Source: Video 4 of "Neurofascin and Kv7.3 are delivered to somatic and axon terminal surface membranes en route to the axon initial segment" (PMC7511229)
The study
The authors express fluorescently tagged Neurofascin186 (Nfasc186), a transmembrane protein of the axon initial segment, in cultured cortical neurons and use live imaging, photobleaching and photoconversion to study how it is transported and reaches that domain.

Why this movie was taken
It is part of the vesicle-tracking work. Cultured rat cortical neurons were transfected at 3-4 days in vitro with Nfasc186 fused at its C-terminus to mCherry, and imaged live 16-20 h later on a wide-field microscope (100X objective, 100 ms exposure). The grey signal is Nfasc186-mCherry; this tag is not selective for protein at the cell surface. No drug treatment is mentioned. Single panel: a stretch of one axon running left to right. Printed arrows define direction: anterograde is rightward, retrograde is leftward. One image every 0.5 s; the printed clock runs from 00:00 to 30:00 s, read as 0 to 30 s (seconds and hundredths). The file repeats images (182 frames, about 61 distinct). Scale bar 5 µm.

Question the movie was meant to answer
Do Nfasc186-mCherry signals move along the axon, and if so in which direction or directions and how fast?

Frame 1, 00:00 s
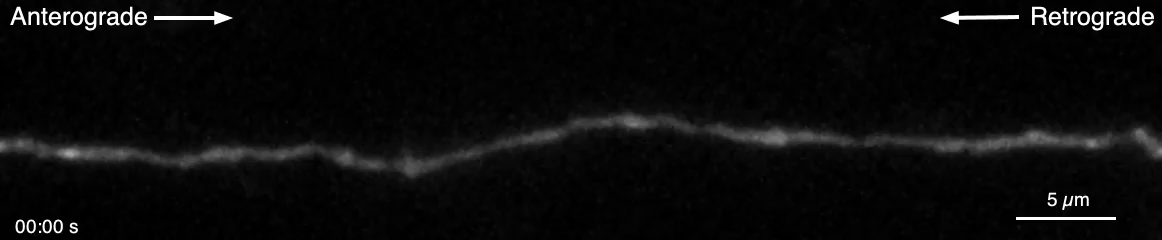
The axon of a young cortical neuron is carrying Nfasc186, a transmembrane adhesion protein that in mature neurons is concentrated at the axon initial segment, held there by the ankyrinG scaffold beneath the membrane. The neuron makes Nfasc186 in the soma, so the protein must travel out, either inside vesicles or by diffusing within the plasma membrane after insertion. Axonal microtubules are known from other work to lie with their plus ends pointing away from the soma, so kinesins generally haul vesicles anterogradely and dynein hauls them back, typically at around a micrometre per second. Imaging every 0.5 s should capture such runs, whereas diffusion in the membrane would not produce discrete spots moving steadily one way.

At this moment Nfasc186-mCherry lines the whole stretch of nearly 60 µm, with brighter patches along it and a fairly smooth, uneven band in the close-up. The continuous signal probably combines protein in the surface membrane with internal carriers, because the tag reports both. The patches could be vesicles, clusters of protein or simply thicker axon, and a single frame cannot separate these. Nor does it show whether this stretch includes the initial segment. Displacement in the coming seconds will identify which signals are transported cargo.

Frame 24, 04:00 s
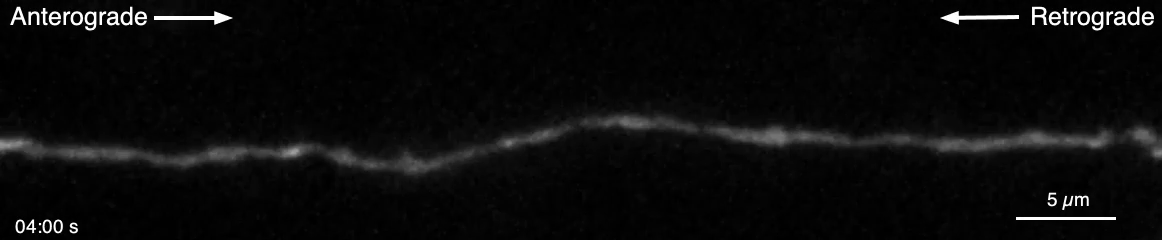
The axon is hauling a packet of Nfasc186-mCherry away from the soma. The bright spot near the proximal end of this stretch at 0 s covers about 11 µm in 4 s, an average near 2.8 µm/s. Its run is uneven: 4-5 µm/s in the first second, about 2.5 µm/s until 3 s, a halt of half a second, then over 4 µm/s as it restarts.

Diffusion in the membrane would spread the spot and carry it only a micrometre or two in this time, so this is most likely a vesicle pulled along microtubules by kinesin. The speed exceeds the micrometre per second I gave as typical (BACE1 carriers in cultured sympathetic axons average about 1.4 µm/s and peak near 2.5 µm/s [PMC5132087]), so this cargo is fast. The halt may reflect crowding or a motor briefly letting go; the motor is not identified here.

The larger distal patches stay put, so they are probably thicker axon, membrane protein or stalled carriers. Signal has also brightened at the proximal edge, perhaps another carrier arriving. Below the axon's bend, a dim spot shifts about 3.5 µm toward the soma between 3 and 4 s. It is a possible first dynein-driven return, too faint and brief to be sure.

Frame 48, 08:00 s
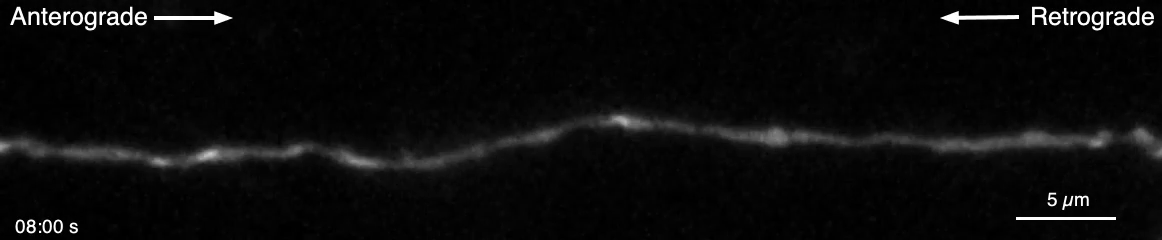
The axon is now moving several packets of Nfasc186-mCherry outward, one behind another. The brightening at the proximal edge was indeed a new carrier: it entered, moved at nearly 4 µm/s from 4.5 to 5.5 s, stood still until 6.5 s, then ran on at about 3.5 µm/s. From where it halted, a dimmer spot ran ahead by 6 s at nearly 5 µm/s and reached the next dip in the axon by 8 s, so the halted signal probably held two overlapping carriers. A further spot followed in by 6.5-7 s. This stop-and-go movement fits vesicles whose kinesins pause or briefly let go of the microtubule.

The earlier packet can be followed throughout. It dims for half a second or so around 6 s but keeps near 4 µm/s, and it is the spot now at the axon's bend, about 17 µm on from its place at 4 s. Its earlier halt was therefore only brief.

The large distal patch stays fixed while spots move elsewhere, so it is probably membrane signal, thicker axon or stalled cargo. The dim spot that moved toward the soma is lost after 4.5 s, and another near the dip may shift about 2.5 µm the same way from 7 to 8 s. Delivery is mainly outward.

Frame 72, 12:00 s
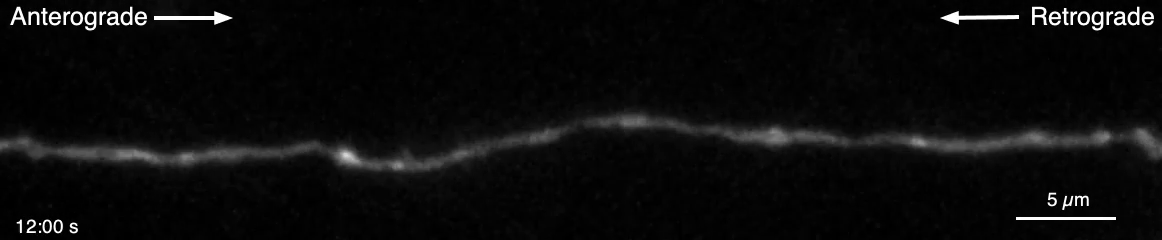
The axon keeps sending Nfasc186-mCherry outward, but now one carrier runs on while others stall. The packet at the bend at 8 s moves about 15 µm distally by 12 s, averaging roughly 3.7 µm/s. It slows to near 1.5 µm/s while crossing the large stationary patch around 10-10.5 s, then regains 4-5 µm/s. The patch remains, so the axon may be locally wider or crowded there without blocking traffic.

A bright proximal packet travels about 7 µm to the dip by 10 s, and bright signal then stays there through 12 s. Another spot had been waiting about 1 µm ahead in the dip since 8 s. As the packet arrives, some cargo moves on: part stops again about 2.5 µm ahead by 11 s, and a dimmer part runs farther. The cargo left behind may be paused, tethered or docked; fusion with the membrane cannot be judged here.

The spot following that packet never reaches the dip. After 9 s it, or a carrier it overlaps, shifts about 3 µm toward the soma by 10 s and halts, a possible takeover by dynein. A new carrier enters proximally, runs outward at 4-5 µm/s from 10 to 11 s, and almost stops by 12 s.

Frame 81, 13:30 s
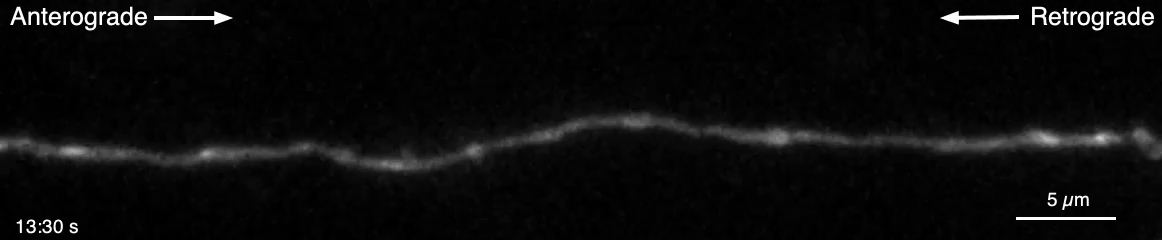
The axon now releases the cargo that had stalled, while a probable retrograde run appears near the proximal end. The Nfasc186-mCherry packet at the dip stays put until 12.5 s, then advances at 2-3 µm/s and leaves only weak signal behind. The spot about 3 µm ahead starts at the same time, at about 4 µm/s, and the dimmer one that had run on from the dip climbs toward the bend's crest at 4-5 µm/s. This favours a temporary pause over stable docking, probably ended when kinesins re-engaged the microtubule. The signal that moves on is dimmer, so the bright spot may have held several overlapping carriers that separated; loss into the membrane cannot be excluded.

The distal packet keeps running, about 6.5 µm in 1.5 s (over 4 µm/s).

Proximally, the carrier that had almost stopped at 12 s now shifts about 3 µm toward the soma by 13 s, then nearly stops again. One vesicle could carry both kinesin and dynein and turn back this way. Another spot lies just ahead of it, however, so two carriers crossing would look similar at 0.5 s sampling. Traffic is still mainly outward.

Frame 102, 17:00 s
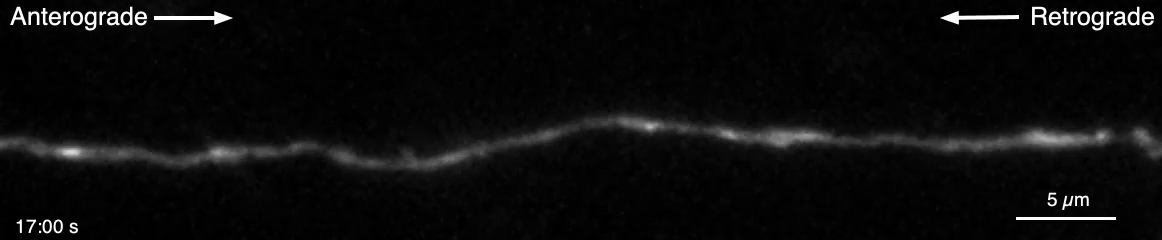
The axon now carries a clear retrograde run. Near its distal end, an Nfasc186-mCherry signal sets off toward the soma at 14 s and appears farther along in every image, reaching the distal side of the large patch by 17 s: about 12.5 µm at a mean near 4.2 µm/s. Seven positions on one course argue against neighbours swapping brightness. Dynein probably draws it, perhaps for recycling or degradation; in fly axons the related adhesion molecule Neuroglian also travels both ways [PMC6640005]. The signal is about 2 µm long, against about 1 µm for most outgoing spots, so it may be a larger or tubular carrier, or several vesicles together. A second bright signal shifts about 2 µm the same way between 16.5 and 17 s.

Outward transport continues. The leading spot released from the dip climbs to the crest by 16.5-17 s at 2-4 µm/s. There another spot had lingered since 14 s; it leaves distally after 16 s at 3-5 µm/s. The bright dip packet itself stalls about 5 µm beyond its old place from 14.5 s. Like the dip, the crest seems to be a temporary pausing site, possibly because curvature or microtubule ends interrupt motor runs.

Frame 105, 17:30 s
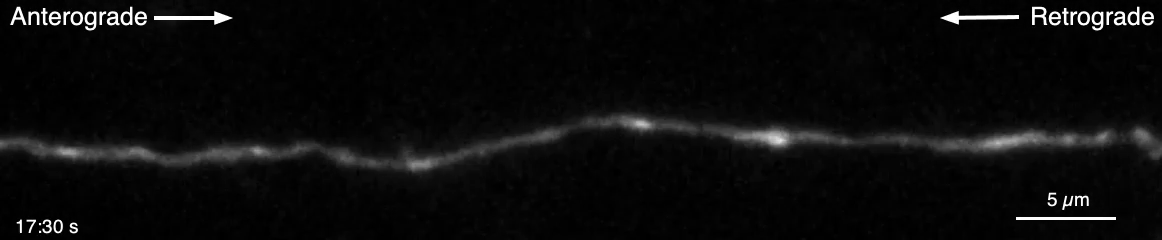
The axon is probably carrying a second Nfasc186-mCherry packet back toward the soma, and this run is now better supported. The distal signal that shifted retrogradely between 16.5 and 17 s moves about another 2.5 µm the same way by 17.5 s, 4-5 µm/s, leaving dimmer axon behind. Two successive steps of similar size favour a dynein-driven carrier over neighbours merely swapping brightness. It is about 2 µm long, like the first return carrier, so it too could be several carriers travelling together. Its destination is unknown.

The first return carrier meantime meets an outgoing spot at the large patch. At 17 s they lay on opposite sides of it, the outgoing spot about 2.5 µm proximal and the return signal just distal. By 17.5 s both places have dimmed, the patch is bright, and weak elongated signal extends to its proximal side. Opposed carriers overlapping there explain this best, but one interval cannot show whether they pass. Signal also brightens in the distal part of the dip as the stalled packet beyond it dims, consistent with a short move toward the soma. Signal at the crest persists, consistent with a pause there.

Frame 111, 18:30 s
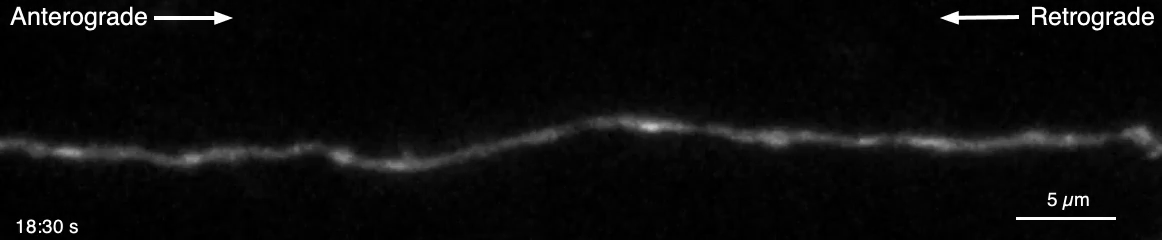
The axon lets opposed carriers through the large patch and already brings the next pair toward each other. By 18 s a compact Nfasc186-mCherry spot lies about 2 µm distal of the patch and runs roughly 2.5 µm farther by 18.5 s, while dimmer, elongated signal lies about 3 µm proximal of it and nears the crest by 18.5 s. The outgoing spot is about 1 µm long and the returning one about 2 µm, as before they met, which favours passing over rebound. The patch itself remains, so both went through local membrane signal or stalled cargo.

The second retrograde packet covers another 3.5-4 µm in 1 s, near 4 µm/s. Its steady course over four successive intervals makes chance brightness changes unlikely and fits dynein-driven cargo, though its elongated signal may still hold several carriers.

Proximally, two more spots run outward, one at about 4 µm/s and one behind it near 2.5 µm/s, so carriers sharing this stretch move independently, probably with different motor engagement. Signal at the crest lingers, while that in the dip slides another 1.4 µm or so toward the soma, a slow return.

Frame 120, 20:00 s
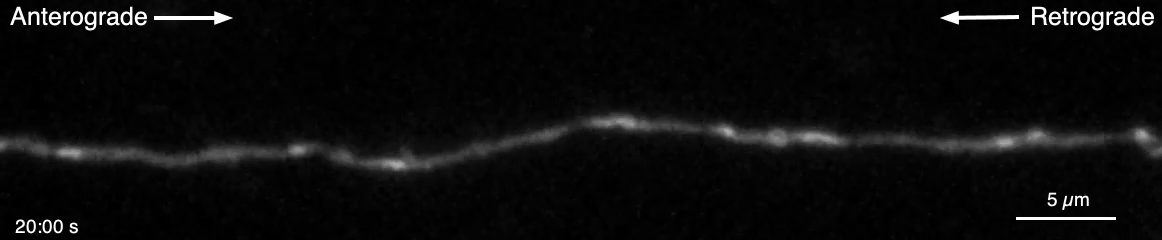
The axon carries two Nfasc186-mCherry packets past each other on the same stretch, the clearest evidence yet that opposed cargoes share it. The second retrograde packet and the spot that left the large patch merge into one brighter signal at 19 s, then separate. The first continues about 5.5 µm toward the soma by 20 s (near 3.7 µm/s), the second about 7 µm outward (4-5 µm/s). Each also keeps its length, about 2 µm for the returning signal and 1 µm for the outgoing spot. This argues for passing rather than bouncing, probably on different microtubules or sides of one. The retrograde packet now nears the large patch, which stays distinct.

At the dip, an incoming carrier slows from nearly 4 µm/s to about 1 µm/s or less as it joins the signal there, so this site again interrupts runs. Another carrier behind it advances at 4-5 µm/s, then slows at the small rise before the dip. At the crest, a spot departs distally near 3 µm/s while elongated signal shifts about 1.5 µm toward the soma. This is probably the first return carrier emerging, after being slowed by the crest. The most proximal bright spot is stationary.

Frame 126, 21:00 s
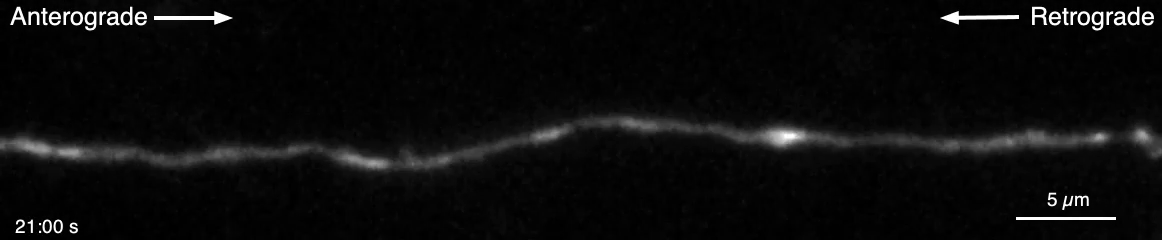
The axon now brings an outgoing and an incoming Nfasc186-mCherry carrier together at the large stationary patch. The spot that left the crest runs about 2.5 µm into it by 20.5 s (near 5 µm/s), while the second retrograde packet slows to roughly 1-2 µm/s. By 21 s the two form a single bright signal with the patch. Overlap within an unresolved space is likelier than fusion; whether they pass will show next. The labelled axon looks about 0.9 µm wide at the patch against 0.6-0.7 µm on either side, so the patch is probably a small axonal swelling rather than a stalled small vesicle. A faint ring at 20 s is too brief to define it further.

The first return carrier moves on from the crest, about 3 µm in 1 s, and lies between crest and dip by 21 s. At the dip, a weak spot separates distally by 20.5 s, consistent with overlapping cargoes parting, and the carrier that had slowed at the rise enters by 21 s.

Distally, the outgoing carrier advances at nearly 5 µm/s; another enters proximally, behind the stationary spot.

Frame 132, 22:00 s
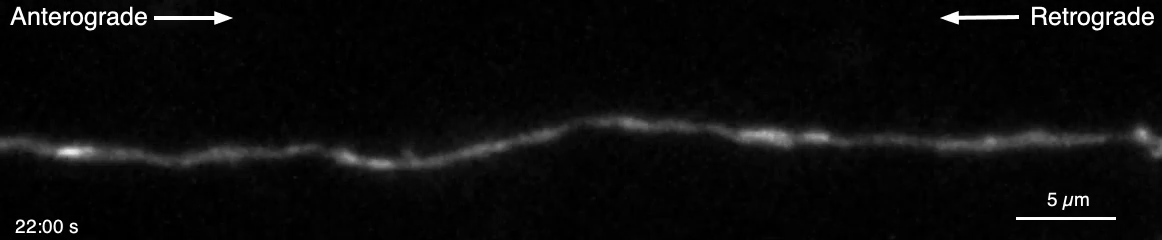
The axon resolves the encounter at the large patch into separate Nfasc186-mCherry signals, favouring overlap over fusion. By 21.5 s one spot emerges distally, about 1.4 µm beyond the former bright peak (near 3 µm/s), while signal extends roughly 0.8 µm toward the soma on the other side. This is what passing would produce, though a rebound of either carrier is not excluded. Both then slow: the distal spot barely moves by 22 s, and the proximal edge advances only another 0.3-0.4 µm. The swelling thus probably slows traffic from both directions, perhaps through crowding or opposing motors acting on one cargo.

The first return carrier continues toward the dip, dim and elongated, about 3.8 µm in 1 s. This clear track shows that it was only delayed at the crest.

Near the proximal end, the newly entered carrier closes on the stationary spot, which brightens and hardly shifts, so cargo probably accumulates there. The distal carrier is no longer seen at its former place as the spot across the dark gap brightens, consistent with an outward run near 4 µm/s. Signal at the dip only shifts back and forth.

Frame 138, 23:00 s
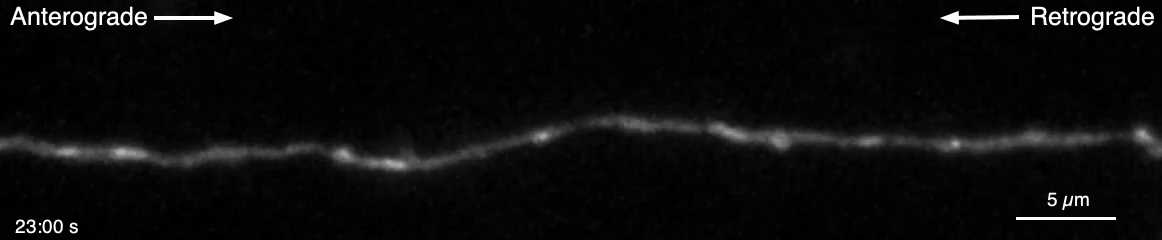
The axon lets both carriers leave the swelling, which supports passing over rebound or fusion. On its distal side, the stalled Nfasc186-mCherry spot resumes its outward run at about 3 µm/s and then 2 µm/s. On the proximal side, signal holds until 22.5 s, then extends about 1.3 µm toward the soma by 23 s as a separate elongated packet. The compact carrier is again the outgoing one and the 2 µm long carrier the returning one, as before they met. The retrograde carrier was thus probably delayed, not captured, although material exchange in the swelling is not excluded.

The first return carrier runs on into the dip at 4-5 µm/s and by 23 s overlaps the signal waiting there. Behind it, a compact spot appears between dip and crest and creeps outward less than 1 µm.

Near the proximal end, the accumulated cargo separates: one part advances about 1.7 µm by 22.5 s (near 3.5 µm/s), then slows to about 2 µm/s, leaving a dimmer stationary spot. Its brightness was thus at least partly temporary overlap. Farther out, a small spot shifts about 2 µm toward the soma over 1 s, probably a slower dynein-driven run.

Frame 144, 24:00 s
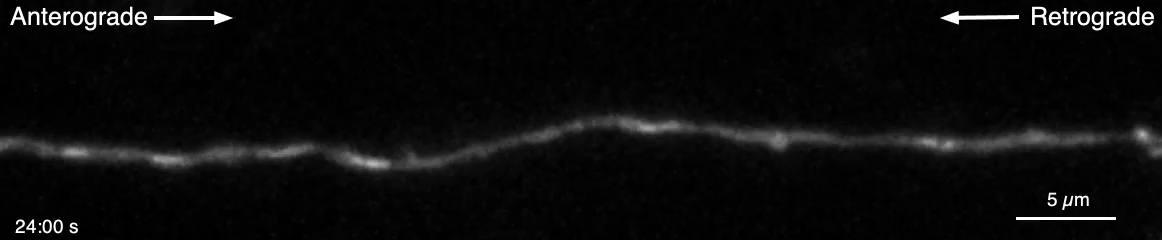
The axon completes a return run past the swelling: the Nfasc186-mCherry packet that left its proximal side travels about 4 µm toward the soma and reaches the crest by 24 s, at 3-5 µm/s. Such quick recovery supports a temporary delay in the swelling, with a dynein-driven carrier most likely resuming its run on clear track.

The first return carrier, ahead of it, crosses the dip. Elongated signal shows on the dip's proximal edge at 23.5 s and lies past the rise by 24 s, about 5 µm on from its place at 23 s. It hardly pauses, so the dip does not hold every cargo. Signal waiting at the dip brightens as it passes, then shifts about 1.4 µm distally. Forward release is plausible, but changing overlap could look similar. The compact spot between dip and crest moves out nearly 2 µm.

Farther out, an outgoing carrier covers about 2 µm by 23.5 s (near 4 µm/s), then halves its speed as it meets the spot that had been shifting retrogradely, which has now almost stopped. Crowding could slow both, but their overlap does not show contact.

Near the proximal end, the separated packet speeds up to about 2.5 µm/s, while the spot behind it barely moves.

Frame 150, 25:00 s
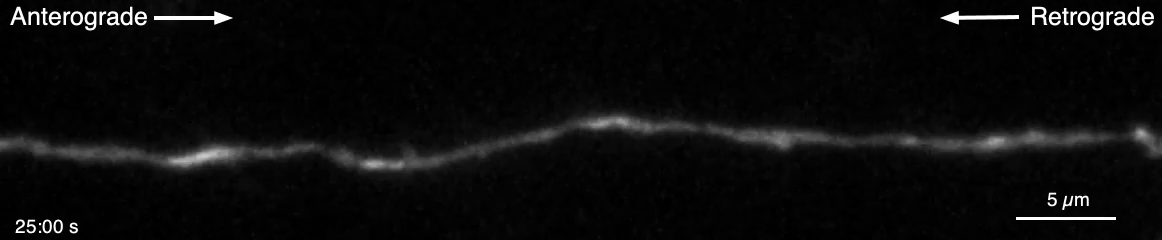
The axon restarts the cargo that had stood still near the proximal end. The Nfasc186-mCherry spot runs outward at about 5 µm/s and by 25 s catches the packet ahead, which slows from roughly 2.7 to 2 µm/s. The long halt was therefore probably a pause, not stable docking. The first return carrier reaches the same place from the other side, about 4 µm in 1 s, so the single long signal at 25 s probably contains three overlapping carriers, two outgoing and one returning.

At the crest, the second retrograde packet continues toward the soma but slows to 2-3 µm/s, supporting the crest as a place where runs are interrupted in both directions. The compact outgoing spot climbing from the dip side meets it there by 25 s.

Farther out, the encounter seen at 24 s resolves: one carrier advances about 3 µm outward (near 3 µm/s) while a faint spot drifts nearly 2 µm toward the soma. Passing is again likelier than fusion, with crowding only a brief delay. Signal at the dip and swelling remains in place.

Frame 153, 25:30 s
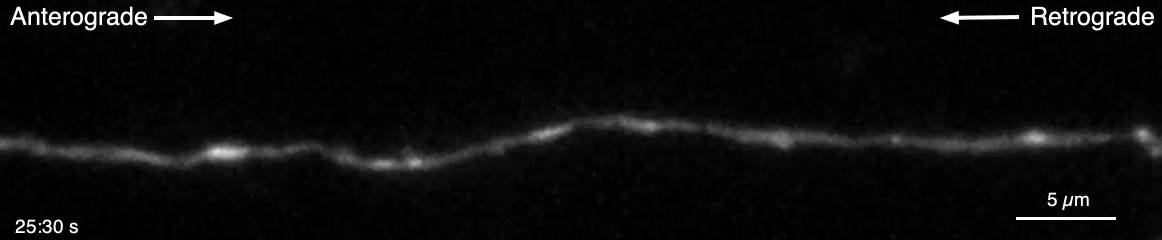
The axon's three-carrier overlap near the proximal end breaks up. The first return carrier reappears on the soma side as dim Nfasc186-mCherry signal about 2 µm long, having moved roughly 3 µm. The joined outgoing signal advances about 1 µm at its leading edge and becomes shorter and brighter. Its trailing edge moved nearly 2 µm, partly because the return carrier left it and perhaps because the rear carrier is still gaining on the front one. Overlap does not show fusion.

The crest's cargo separates in opposite directions: one spot lies 2-3 µm nearer the soma and another roughly 2 µm farther out. The returning signal is the long one and the outgoing spot the compact one, as before, so the retrograde packet probably regained 4-5 µm/s after passing an outgoing carrier.

The dip also shows a spot about 1.7 µm distally, with dimmer signal left behind. Farther out, an anterograde carrier advances some 2 µm into its neighbour's position, while the faint retrograde spot drifts another 0.8 µm toward the soma. The swelling's signal stays put.

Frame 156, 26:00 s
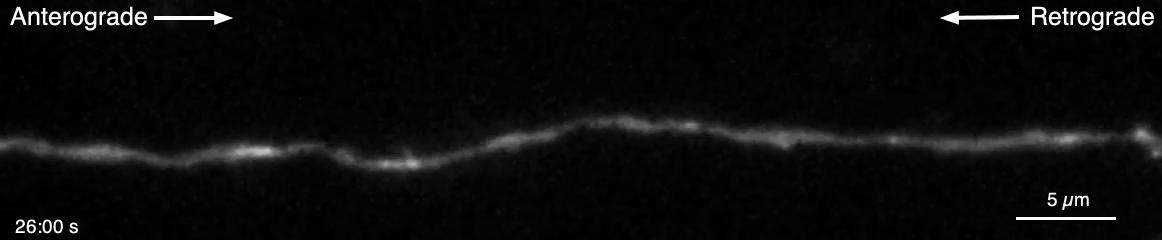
The axon keeps the two carriers from the crest on opposite courses, which supports passing rather than rebound. The inner Nfasc186-mCherry packet moves another 2.5 µm or so toward the soma, while the outer spot advances about 2 µm distally, both at 4-5 µm/s. Such opposed runs are best explained by separate dynein-driven and kinesin-driven cargoes, though the motors are not identified here. Near the proximal end the first return carrier keeps going too, another 2 µm toward the soma, so its crossing of the outgoing packets cost it little time.

The joined proximal packet climbs toward the rise before the dip at about 2.5-3 µm/s. Its brightest part shifts from its rear to its front, so the faster carrier may be overtaking the slower one; fusion is not needed to explain this.

At the dip, the distal spot stays and signal fills the gap behind it, so that movement was only a short shift within a pausing site. Farther out, the outgoing carrier emerges about 1.5 µm beyond its neighbour's position, near 3 µm/s. The swelling's signal persists.

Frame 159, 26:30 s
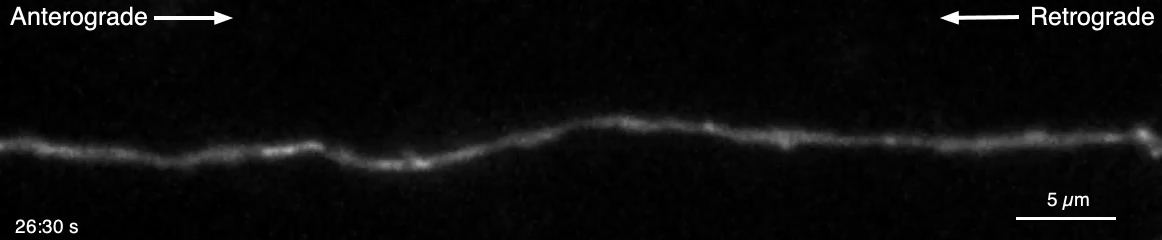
The axon pulls the joined proximal packet apart again as its carriers reach the rise before the dip, supporting overtaking rather than fusion. The brighter Nfasc186-mCherry segment advances about 1.1-1.3 µm (2-2.6 µm/s), while a separate spot now sits on the rise about 1.5-2 µm ahead. If this spot is the faster carrier, it covered roughly 2.6 µm (about 5 µm/s), matching the speed at which it first caught up. Weak signal already on the rise, or a short return from the dip, could also contribute. Independent kinesin-driven vesicles would produce such a meeting and parting.

Both long return carriers continue. The inner one dims but is still seen about 2.5 µm nearer the soma, at the distal side of the dip's approach (near 5 µm/s), and the first one advances a similar distance at the proximal end. Beyond the crest, the outgoing spot slows to nearly 2 µm/s. The dip dims but keeps some cargo. Farther out, the outgoing carrier runs on another 2 µm, leaving the small retrograde spot behind it. The swelling's signal stays put.

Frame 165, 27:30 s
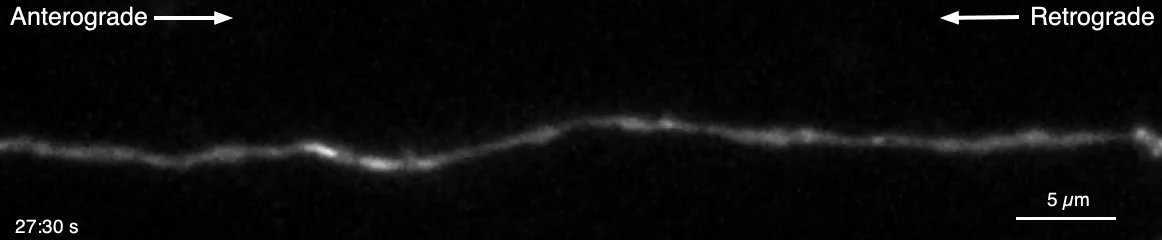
The axon probably turns one Nfasc186-mCherry carrier round beyond the crest. The compact spot that had been going outward shifts about 1 µm toward the soma in each of two intervals (roughly 2-2.5 µm/s). It is the only spot seen there, alike in size before and after, so reversal is likelier than a second carrier taking its place. Competing kinesin and dynein on one vesicle would allow this.

The first long return carrier leaves the proximal end of the stretch by 27 s. It probably crossed nearly all of it, about 53 µm since 14 s at a mean near 4 µm/s, though it was merged with other signals at several places.

Between the rise and the dip, opposed cargoes overlap. The rear outgoing packet advances near 2 µm/s and the front one about 2 µm by 27 s, then more slowly into the dip. The second return carrier comes the other way into the dip's distal part at about 4 µm/s. The dip brightens at 27 s, then the signal near the rise becomes the brightest, so cargo held in the dip is probably moving back as well. The swelling retains signal while a weak spot appears more than 1 µm distally, too little to establish a run.

